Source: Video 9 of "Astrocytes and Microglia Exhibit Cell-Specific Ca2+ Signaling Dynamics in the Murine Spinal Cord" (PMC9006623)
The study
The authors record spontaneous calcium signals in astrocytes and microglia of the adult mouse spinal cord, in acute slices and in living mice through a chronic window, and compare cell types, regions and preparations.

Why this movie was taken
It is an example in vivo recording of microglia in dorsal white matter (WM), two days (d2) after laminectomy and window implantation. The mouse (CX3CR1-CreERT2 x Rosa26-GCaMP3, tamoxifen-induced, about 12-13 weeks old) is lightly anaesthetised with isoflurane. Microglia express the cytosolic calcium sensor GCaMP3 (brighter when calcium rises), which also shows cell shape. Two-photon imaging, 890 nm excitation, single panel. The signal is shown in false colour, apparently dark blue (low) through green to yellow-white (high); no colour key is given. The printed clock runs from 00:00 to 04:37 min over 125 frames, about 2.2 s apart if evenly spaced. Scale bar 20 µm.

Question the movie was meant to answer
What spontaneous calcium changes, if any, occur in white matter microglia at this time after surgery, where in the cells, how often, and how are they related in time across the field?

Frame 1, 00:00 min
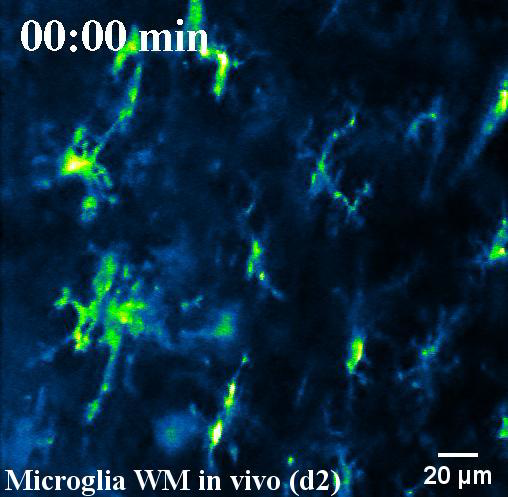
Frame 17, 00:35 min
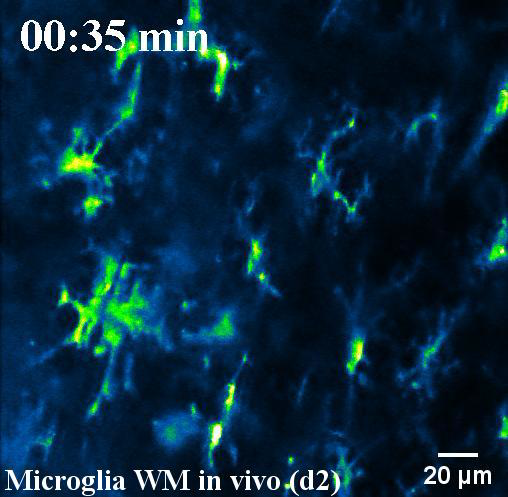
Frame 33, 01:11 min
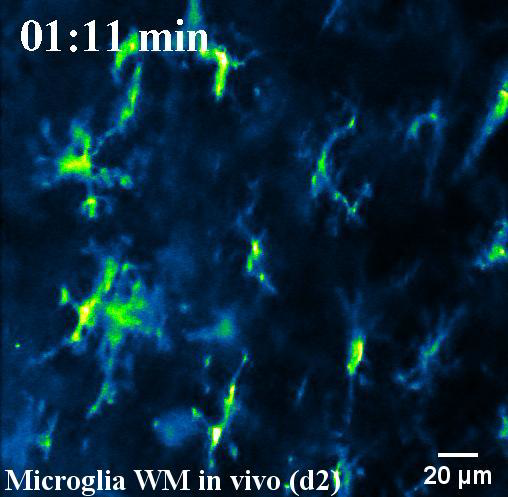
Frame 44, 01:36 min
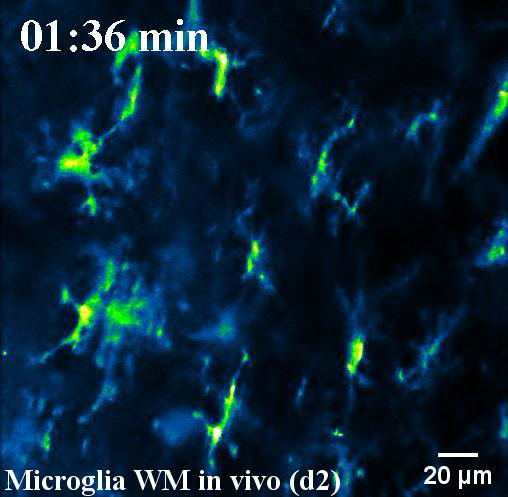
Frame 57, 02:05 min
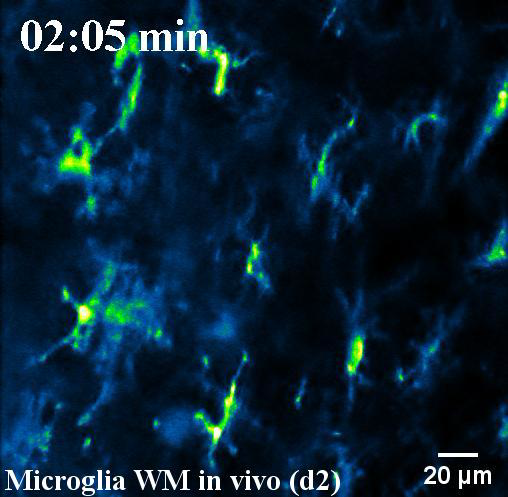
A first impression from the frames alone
A tiny labelled particle travels away from the bushy cell at about 15 µm/min. Frames: a compact bright dot, roughly 2 µm or less, lies left of the bushy cell at about 00:46. It shifts steadily outward in successive sheets (00:53, 01:02, 01:09, 01:18, 01:33) and reaches the field edge by 01:36. The path is about 13 µm in 50 s by eye from the scale bar, while neighbouring cells stay in place. No continuous process is seen behind it. Knowledge: this is much faster than usual microglial process extension (a few µm/min or less) and too small for a whole crawling leukocyte in focus. Inference: it could be a shed microglial fragment or vesicle carried by fluid, the bright tip of a process running just out of plane, or part of a crawling CX3CR1-lineage cell. The notes do not mention it.

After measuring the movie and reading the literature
A tiny bright speck glides past spinal microglia
Once, in one of six movies searched, a bright speck under 2 micrometres wide glides steadily for about 21 micrometres through living mouse spinal cord with no visible thread behind it; what it is was not tested, and the paper's activity map shows its path as an unexplained streak.

What cannot be settled comes first: with one plane, one colour and false-colour video, no test can show whether this speck is free, carries GCaMP, or came from the bushy cell. It is one event in one of six movies.

The motion itself is real. The dot can be followed from the first frames, where it is faint and 5-6 µm from a process of the bushy cell, to about frame 50 at the field edge. Over frames 3-50 it moves 20.9 µm net along a 21.7 µm arc, with 0 of 47 steps backward in x and a displacement exponent of 1.96: directed motion, not diffusion. Speed rises from about 9 to 17 µm/min, though the dot also comes into focus, so a tilted path may add to the rise. The field drifts at most 0.3 px and no frames repeat.

Is it a growing process? Nothing brighter than background lies behind or ahead, while a faint neighbouring process stands out clearly. Cortical microglial processes advance at 1.2-2.6 µm/min. A filopodium too thin to see, or out of plane, is not excluded.

Is it a whole cell? Patrolling monocytes average about 9-10 µm/min, which fits the early speed but not the later, and are seen in spinal vessels. The spot stays about 1.6 µm wide for some 50 s without a larger outline, but that width is near the sampling limit.

The favoured inference, at about even odds, is a small body carried on something unlabelled. Large astrocytic vesicles on cultured neurites span 0.011-0.412 µm/s. The speck is within that range but above the mean of 0.126, and never reverses as many of those do. Passive drift in fluid is also possible.

The same tracker found no second long run among 239 tracks here or in five other movies. Short runs of under 5 µm at 10-13 µm/min were listed and not inspected. The injected track was recovered in the d1 movie, only partly at quarter brightness.

The paper does not discuss it, but Figure 4D ii has an unmarked streak on the path, and so has Figure 5B d2. The region mask has a dim patch there, broader than the track, so counting as a calcium region is plausible but unproven. At a fixed pixel the passage mimics a 9 s transient, and the Methods describe no test for moving objects. One region among many would not change the paper's conclusions. Supplementary Figure 3 was not opened.

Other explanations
1. In-focus part of a crawling CX3CR1-lineage leukocyte, ~20%. For: imaging only 2-3 weeks after tamoxifen may leave some monocytes labelled (inference); crawling CX3CR1-GFP monocytes occur in spinal vessels. Against: reviewed patrolling speed in healthy organs ~9-10 µm/min fits the early part but not the later 17; width ~1.6 µm for about 50 s; no larger halo in the dot-centred average. 2. Tip of a very thin or out-of-plane process, ~15%. For: begins near a process; a thread below about 5-10% of the neighbouring process's contrast would escape the wake test. Against: damage-directed processes in mouse cortex measured 1.2-2.6 µm/min, 6-14 times slower; no wake. No filopodium speed paper could be opened. 3. Organelle or travelling calcium hot spot in an unseen microglial process, ~9%. For: directed run; brightness changes. Against: no baseline ridge on the path before or after. 4. Free drift in fluid, ~5%. For: smooth speed and arc, no reversals. Against: no other object flows with it. 5. Separate blinking sites, field drift, codec or splice artefact, ~1%: contradicted by the sub-pixel track, stable field and unique frames.

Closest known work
Nearest opened: PMC8275823 (passages): large astrocyte-derived vesicles carried along neurites, 0.011-0.412 µm/s, mean 0.126; same speed range, but in culture, astrocytic, often bidirectional, identity known. Left as new: one unidentified body moving at such speed in living spinal white matter. PMC5332504 (passages opened): CX3CR1-GFP monocytes crawling in mouse spinal vessels; same organ and promoter, whole cells. PMC8485030 (passages opened): patrolling monocytes ~9-10 µm/min, whole cells. PMC6513965 (passages opened): cortical microglial processes 1.2-2.6 µm/min, slower. Not opened, abstracts only: PMC11710774 (microglial vesicles move at the axon surface), PMC11134632 (autophagic vesicle transport in rat optic nerve in vivo), PMC7402678 (microglial GCaMP in vivo).

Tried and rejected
Drift, repeated frames and blinking at fixed sites rejected. A visible process lengthening behind the dot looked for by wake, aligned averages and path profile; none. Other long movers looked for here and in five movies; none, but thresholds were slightly higher for astroglia d2 and slice (12 against 10), text and scale-bar areas were masked, and links over 4 px per frame are missed. A check returned only its picture and was repeated as a check. Approximate colour-key inversion gives a 2-3 fold integrated rise from early frames to f25-41, then a fall near the edge, where the measuring circle is cut off; the key is not given and fits imperfectly, so focus and calcium cannot be separated.

